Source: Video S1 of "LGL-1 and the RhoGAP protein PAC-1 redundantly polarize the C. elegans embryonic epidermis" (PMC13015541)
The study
The authors remove the polarity protein LGL-1 (deletion allele mib201) and the RhoGAP PAC-1 (RNAi), singly or together, and examine embryonic development and the organisation of epidermal cells.

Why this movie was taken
It follows living embryos over time, to complement still images. Two panels, both labelled PH::GFP, a plasma-membrane marker shown in grey. Left: lgl-1(mib201) embryo, the control. Right: pac-1(RNAi); lgl-1(mib201) embryo; part of a neighbouring embryo is visible at upper right. The two embryos may not be at the same stage at time zero; the paper does not say how they were aligned. Probably spinning disc confocal, at about 20 °C; whether frames are projections or single planes is not stated. One frame every 5 min; the printed clock (hh:mm) runs from 00:00 to 02:50, and some file frames are repeats. Scale bar 10 µm. The orange arrowhead on the right was added by the authors.

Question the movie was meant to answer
How do embryo shape and the epidermis change over time in embryos lacking both proteins, compared with embryos lacking LGL-1 alone?

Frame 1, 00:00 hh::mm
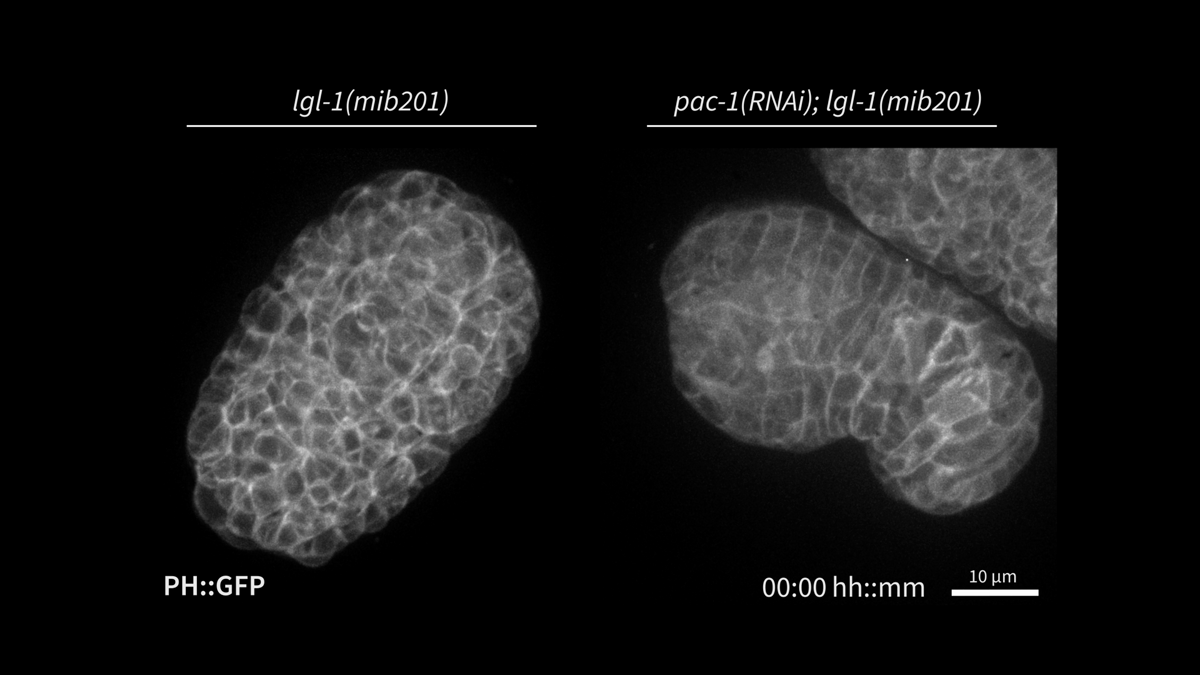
The C. elegans epidermis is a single-layered epithelium that forms dorsally, spreads around the embryo and seals along the ventral midline. Actomyosin contraction, transmitted through cadherin-catenin and DLG-1/AJM-1 junctions, then squeezes the embryo into a worm shape. Those junctions depend on apical-basal polarity. In other work, PAC-1 inactivates CDC-42 at cell contacts, and LGL-1 opposes PKC-3/PAR-6 from the basolateral side, so both may help confine apical PAR activity. During elongation, however, PAC-1 is reported to stabilise cadherin junctions and their actin mostly independently of PAR proteins (PMC13072950), so the two losses could also converge on junctions by separate routes. Worms lacking only LGL-1 are viable, which makes it a useful control. Removing PAC-1 as well tests whether the epidermis stays intact under tension without either.

PH::GFP outlines every membrane, so it reports cell shape but not polarity or junction composition directly. The lgl-1 embryo is still ovoid and packed with small, rounded cells around some larger ones, with no body bend, suggesting that it has not begun elongating and is probably at or before enclosure. The double-depleted embryo is already indented into two lobes, roughly comma-shaped, and the narrow, aligned cells across its midbody look like epidermis. It therefore seems developmentally ahead, so the present difference in shape cannot be read as a phenotype. No rupture is evident in it yet.

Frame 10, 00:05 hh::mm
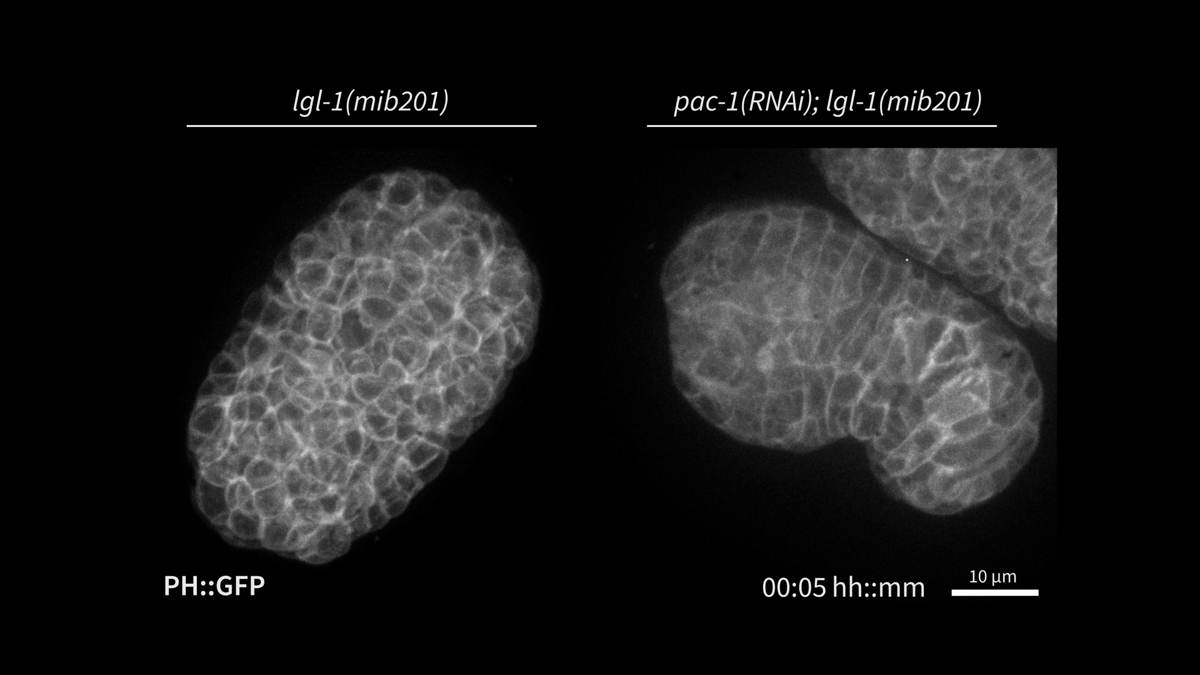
The control lgl-1 embryo remains a compact ovoid of small cells, about 48 µm long, with no bend or lengthening, so elongation has still not begun. Its outline is almost unchanged, yet the large, smooth-looking cell outlines seen at 00:00 have given way to a mosaic of small, rounded cells. A few landmarks keep their place, including a large, dark-centred cell near the middle, so the embryo has probably not rolled far. Division and movement of small surface cells can plausibly change the pattern this much in five minutes, and a slight change in depth could add to it. The newly visible cells probably include neuroblasts, which in wild-type embryos lie exposed ventrally until the epidermis spreads over them. Some adjacent pairs could be recent sister cells, but no division can be followed.

The double-depleted embryo is shown in exactly the same image as at 00:00, and so is its neighbour. The panel is being held, so this is not evidence of arrest.

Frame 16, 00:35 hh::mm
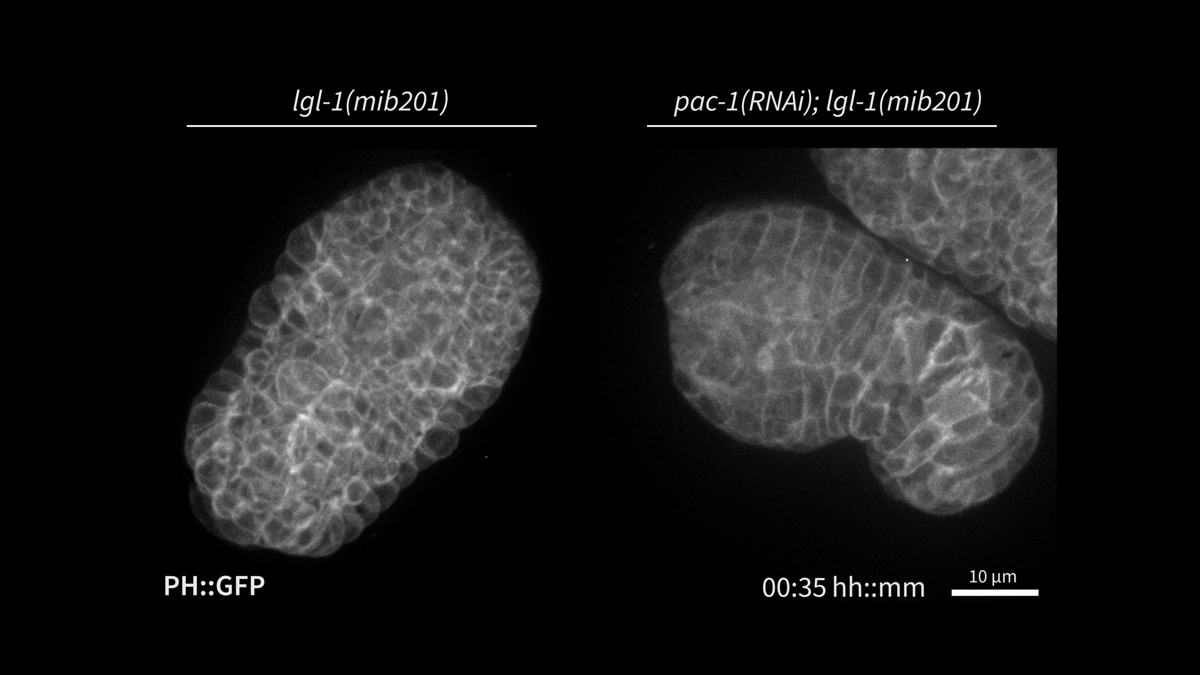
The lgl-1 embryo is still remodelling its cells without elongating: its overall ovoid is unchanged after thirty minutes, but its surface is now a finer mosaic, with rounded cells bulging along both flanks. Continued neuroblast division, as in wild-type embryos at this stage, would give more and smaller cells in the same volume, though no single division can be followed and a shift in focus could contribute. The bulging cells are probably rounded for mitosis or not yet covered by epidermis. One large, round cell keeps its place from about 00:15, too long for mitotic rounding alone; its identity is unclear. Beside it, bright membranes gather into a short line by 00:35, perhaps where cells meet or ingress, but PH::GFP cannot show whether they are contracting.

The double-depleted embryo and its neighbour are both identical in fine detail throughout. Living tissue would not hold so still, so this panel is almost certainly a held image, perhaps to let the younger control catch up. It says nothing yet about the phenotype.

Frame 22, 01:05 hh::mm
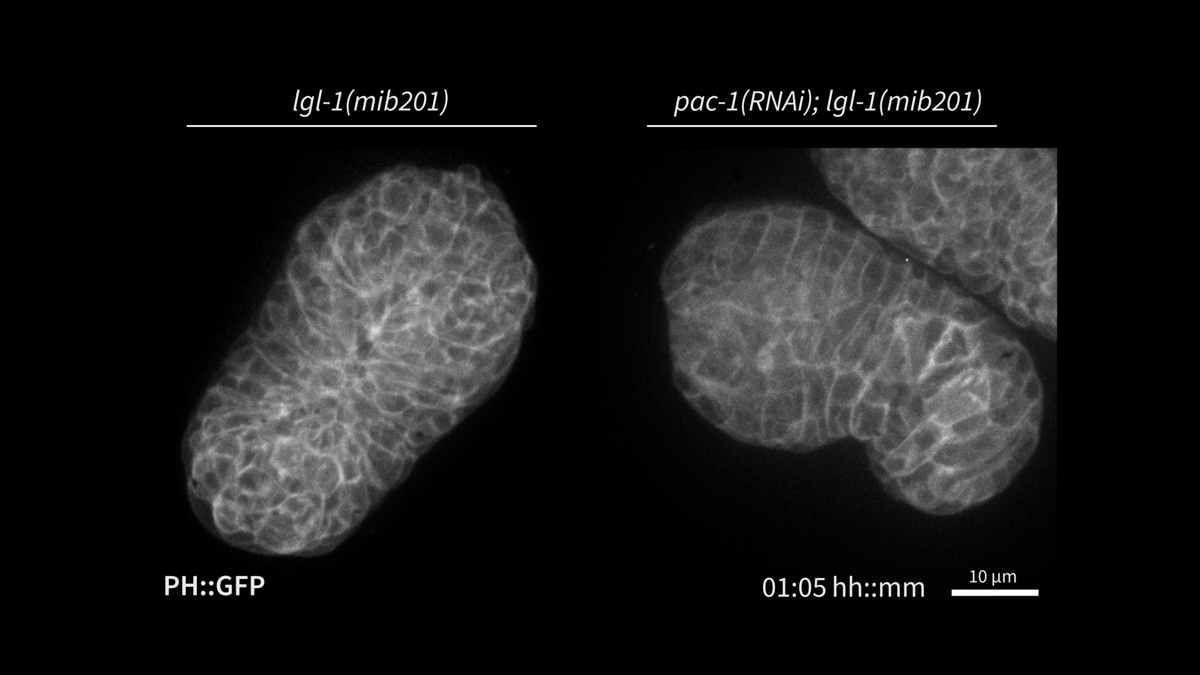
The lgl-1 embryo now appears to be closing its ventral side, most likely by ventral enclosure, when epidermal cells wrap around the embryo and seal it. Its flanks still carry rounded, bulging cells at 00:45, but by 00:50 long, narrow cells stretch inward from both sides toward a spot near mid-body. By 01:05 they radiate around a small dark centre, the bulges have largely smoothed out and a shallow waist has formed. The large round cell is no longer visible after 00:45, perhaps covered or out of focus.

In wild-type embryos, leading cells migrate to the ventral midline, then cells behind them close the remaining pocket with a purse-string-like actomyosin contraction, while neuroblasts beneath form transient rosettes (PMC13072950). Neuroblasts also close the earlier gastrulation cleft with rosettes, about an hour before enclosure movements start (PMC10016700). The radial pattern could therefore include either layer, but the long cells reaching in from the flanks and the new waist, which may mark the start of elongation, fit enclosure better. PH::GFP cannot identify the cells or show actin. If this is enclosure, losing LGL-1 alone does not prevent epidermal spreading.

The double-depleted panel remains a held image, so it offers no comparison yet.

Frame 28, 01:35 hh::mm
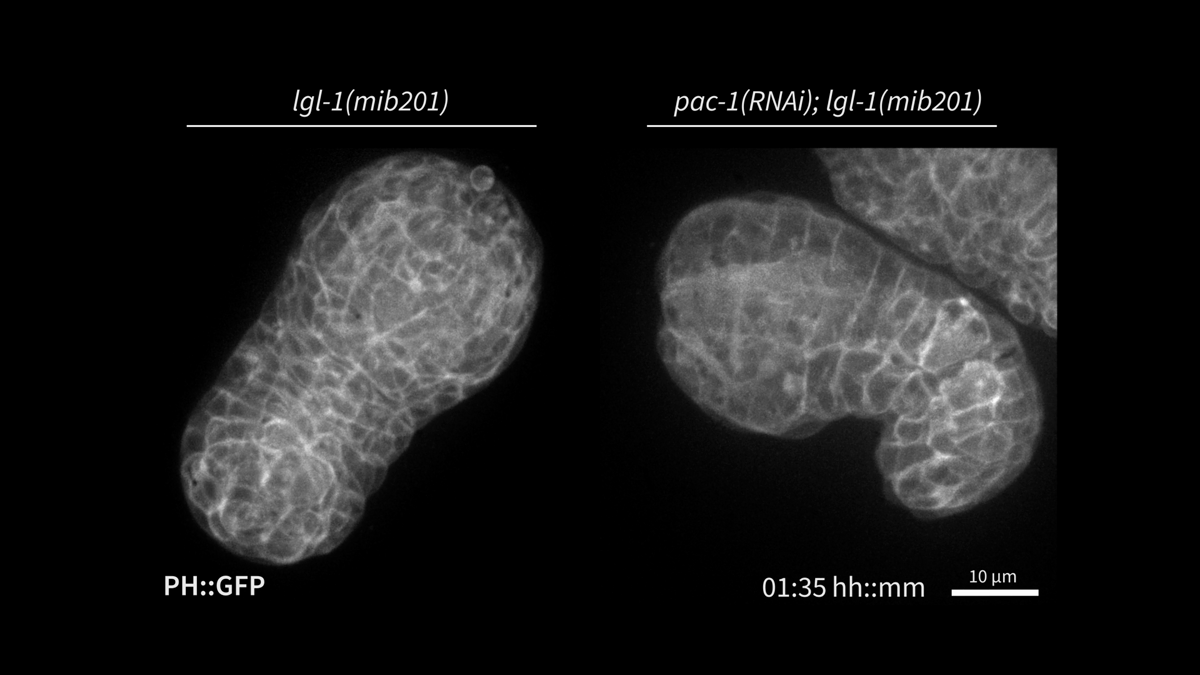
The lgl-1 embryo finishes closing the visible ventral gap and starts to take on a worm shape. Between 01:05 and 01:15 the dark centre narrows into a slit, then a bright line running into the wider, probably anterior lobe. By 01:35 flatter, broader outlines cover that lobe, the waist has deepened and the embryo is about 3 µm longer than at 01:05, consistent with sealed epidermis beginning to squeeze it. A small, bright-rimmed sphere at 01:20 could be an apoptotic corpse, common at this stage in wild type; another round body protrudes at the anterior edge, without any visible breach.

The double-depleted embryo is now truly developing: its cells change from 01:10 onward, ending the held-image period. Its ventral fold deepens and its tail narrows, so enough contractile force is still being transmitted for early bending. In its head, a straight bright band forms across the pharyngeal region from about 01:20. It is probably the nerve ring, which in wild type starts to assemble between the bean and comma stages (PMC5874040). In the tail, long, aligned profiles give way to larger, rounded cells with bright membranes, beneath a dim outer layer that is probably epidermis. These bright cells are therefore probably internal, perhaps gut, and their appearance suggests a deeper view more than epidermal disorganisation. No rupture is visible.

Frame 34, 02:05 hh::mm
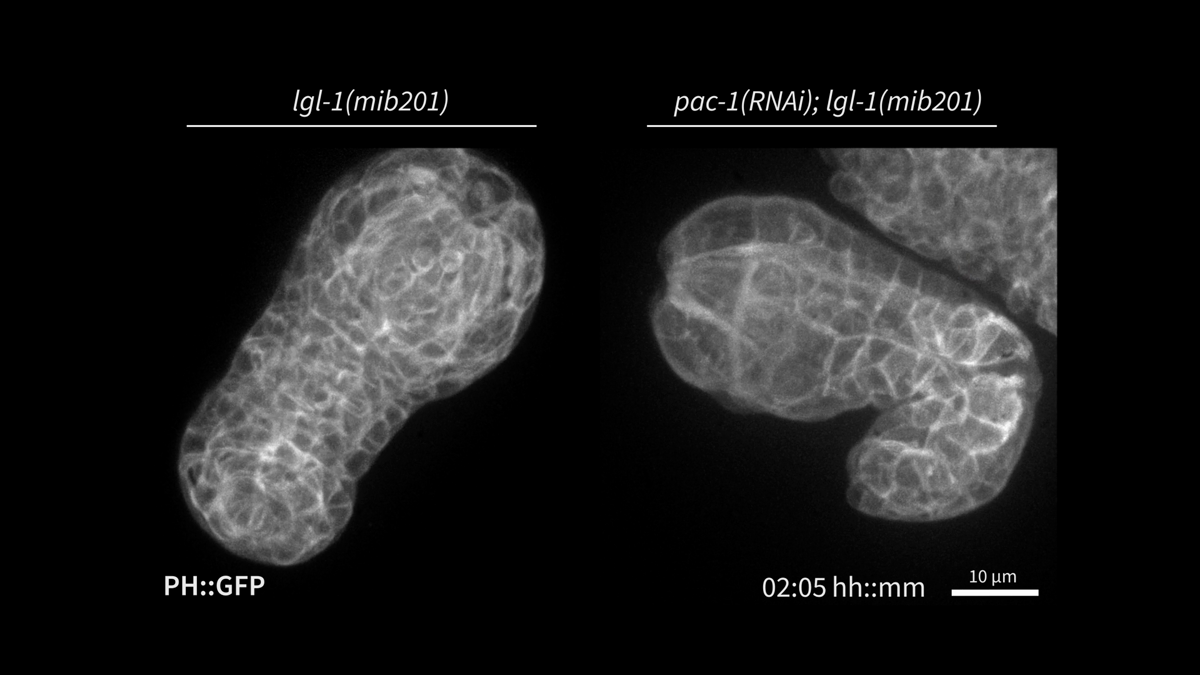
The double-depleted embryo keeps bending, so its contractile system still works, and its tail curls forward beneath the trunk. Two groups of cells with bright membranes, probably internal, sit either side of a dim band at the outer, dorsal side of the bend. From about 01:45 that band becomes distinct, and by 02:05 it is a wedge reaching the embryo's edge, with cells fanning out from its inner end. The wedge is as bright as the dorsal epidermis and clearly brighter than the empty space between the embryos, so it is probably a weakly labelled cell or a fold of the dorsal layer wedged between deeper cells, not an open tear. The small black slit inside it is a fixed mark in the image. No cells spill out. The bright band across the head becomes sharper, and bright lines converge on a notch at the head tip, probably the forming mouth and pharynx, so internal head development continues.

The lgl-1 embryo holds its two-lobed outline while lengthening by about 2 µm. Its head cells settle into concentric arcs, perhaps neural or pharyngeal tissue at a deeper focus, and its round anterior body now lies in a hollow at the head tip instead of protruding. In this probably ventral view, tail folding toward the viewer could be hidden.

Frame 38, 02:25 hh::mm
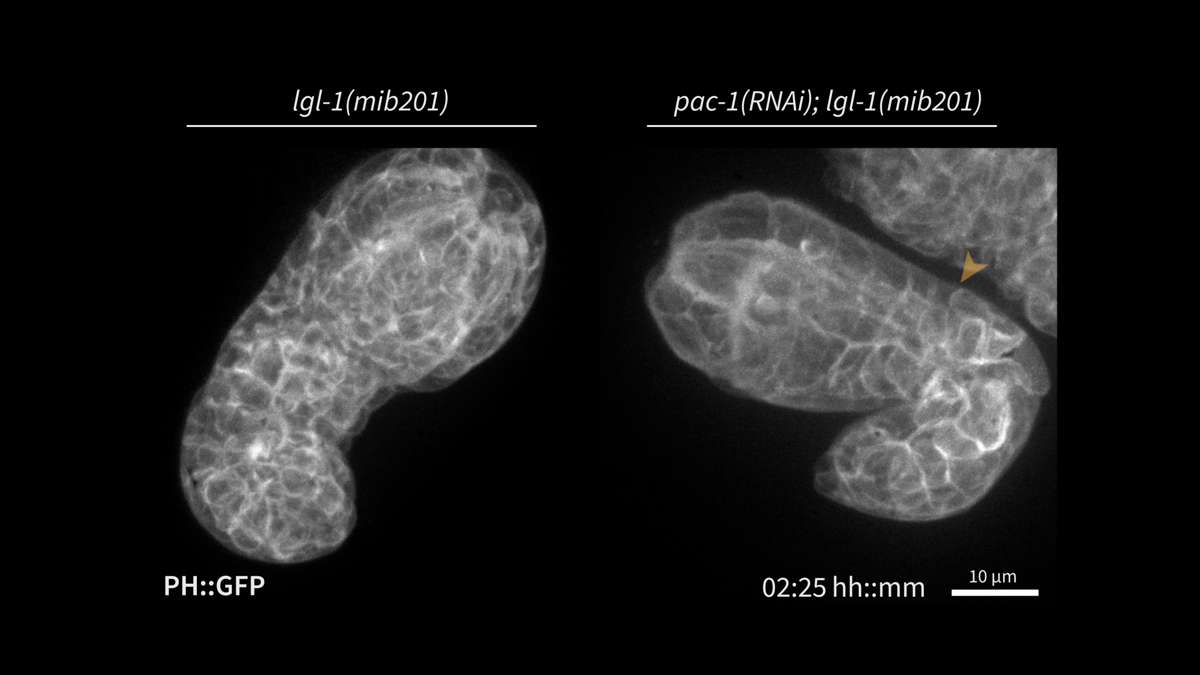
The double-depleted embryo keeps elongating while its dorsal tissue deforms at two places near the bend. Just ahead of the bend, at the authors' arrowhead, a round membrane profile under 2 µm wide appears by 02:15 and grows to about 4 µm by 02:25. It pushes up into the dim dorsal layer, its outer face level with the embryo's surface. At the crest of the bend, the weakly labelled cell or fold swells too: its bright rear margin slides about 3 µm tailward between 02:15 and 02:25, ending in a smooth dome that overhangs the tail side by about 1 µm. The earlier wedge thus becomes a narrow strip beside this moving margin, which fits a swelling cell or shifting fold better than a progressive tear. Pressure from the squeezing epidermis could be forcing cells outward at weak spots, although PH::GFP cannot show whether junctions have failed. No cells spill freely, so these could be early herniation or local blebs. Meanwhile the tail tapers and its tip reaches about 3 µm further beneath the trunk, so contraction still works.

The lgl-1 embryo now shows a one-sided bend, with its opposite flank smoothly curved and no bulge. It has probably rolled toward a side view, revealing ventral folding previously hidden, with some further bending possible.

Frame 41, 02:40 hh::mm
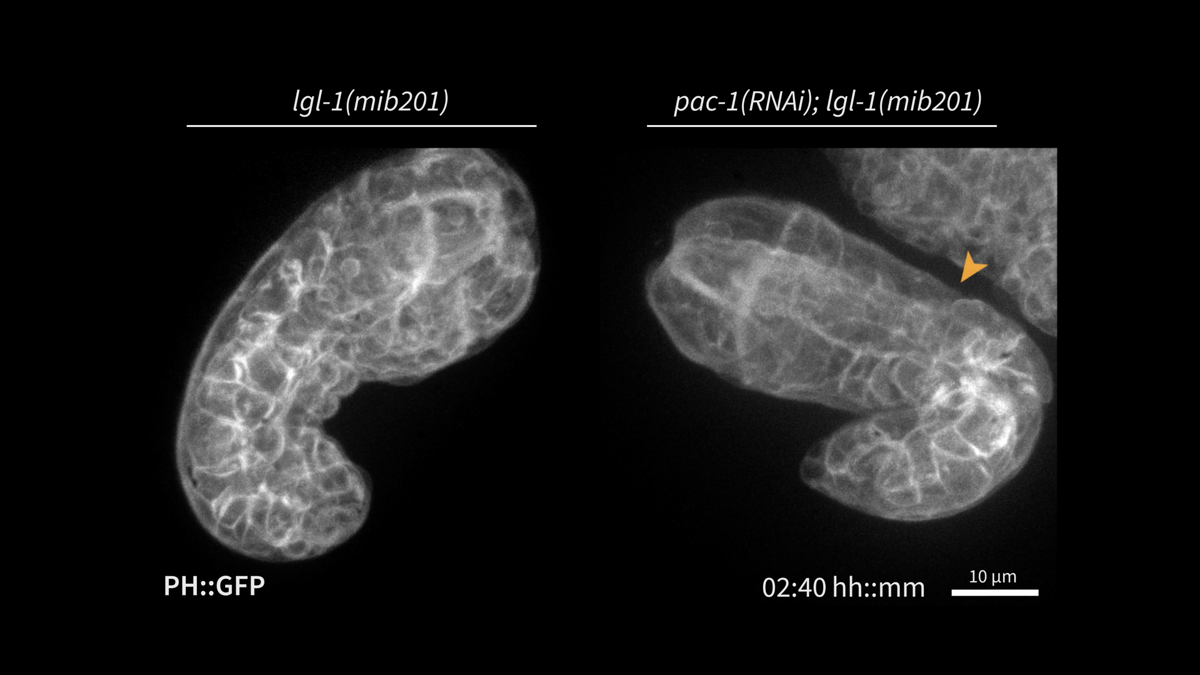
The lgl-1 embryo is now clearly bending into a worm shape. Its ventral indentation deepens and its tail curls forward, while a smooth, thin layer becomes distinct along the dorsal side by 02:35, probably intact epidermis over larger internal cells. Some of this change is rolling and a deeper view, which also reveals bright lines outlining the pharyngeal primordium in the head and, by 02:40, a band crossing it that is probably the nerve ring. Rounded cells crowd the inner bend, perhaps neurons compressed beneath thin ventral epidermis. Losing LGL-1 alone therefore still permits early morphogenesis.

In the double-depleted embryo, the round body ahead of the bend enlarges to more than 5 µm wide by 02:35, then is lower and less distinct by 02:40, so it has not progressed to open rupture. A reversible bleb, retraction or a focus change could explain this. The second dome, at the crest of the bend, persists, and its rear edge still overhangs the tail side slightly at 02:40. Beneath it the bright membranes of deeper cells bunch together, suggesting that tissue is compressed or folded inside the bend. The tail tip advances only about 1.5 µm, so shape change continues slowly.

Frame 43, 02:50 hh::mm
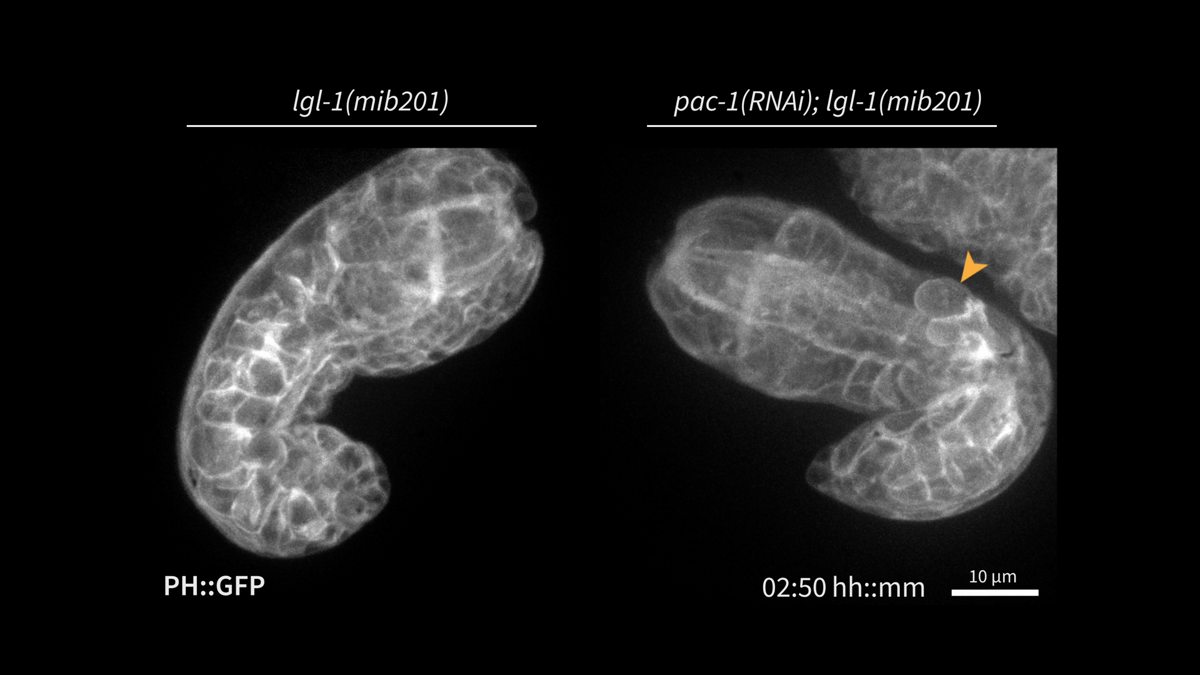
The double-depleted embryo appears to be losing the integrity of its dorsal layer just ahead of the bend. By 02:45 a round, membrane-bounded body about 6 µm across lies at the arrowhead, and by 02:50 it has shifted headward, with a second, smaller lobe beneath it and intensely bright membranes bunched at its base. The body fills the thickness of the dorsal layer and lifts the surface by less than about 1 µm. An internal cell, or part of one, is probably being squeezed outward through a weak point, but a rounding epidermal cell would look similar. The lower bulge at 02:40 was a pause or focus change, not lasting recovery. The dome at the crest of the bend has meanwhile merged into a smooth outline, so that deformation did not progress. Adhesion failing under tension would fit, but PH::GFP cannot show junction breakage and the contents remain enclosed. The tail tip draws back slightly, by under 1 µm, so elongation may have stalled over these ten minutes.

The lgl-1 embryo keeps bending: its tail extends about 2 µm farther forward beneath a smooth, unbroken dorsal surface. A notch at its head tip, probably the forming mouth, is now seen in profile, and the bright band across its head is sharper. LGL-1 loss alone therefore remains compatible with early elongation, although this control is younger and later failure cannot be excluded.

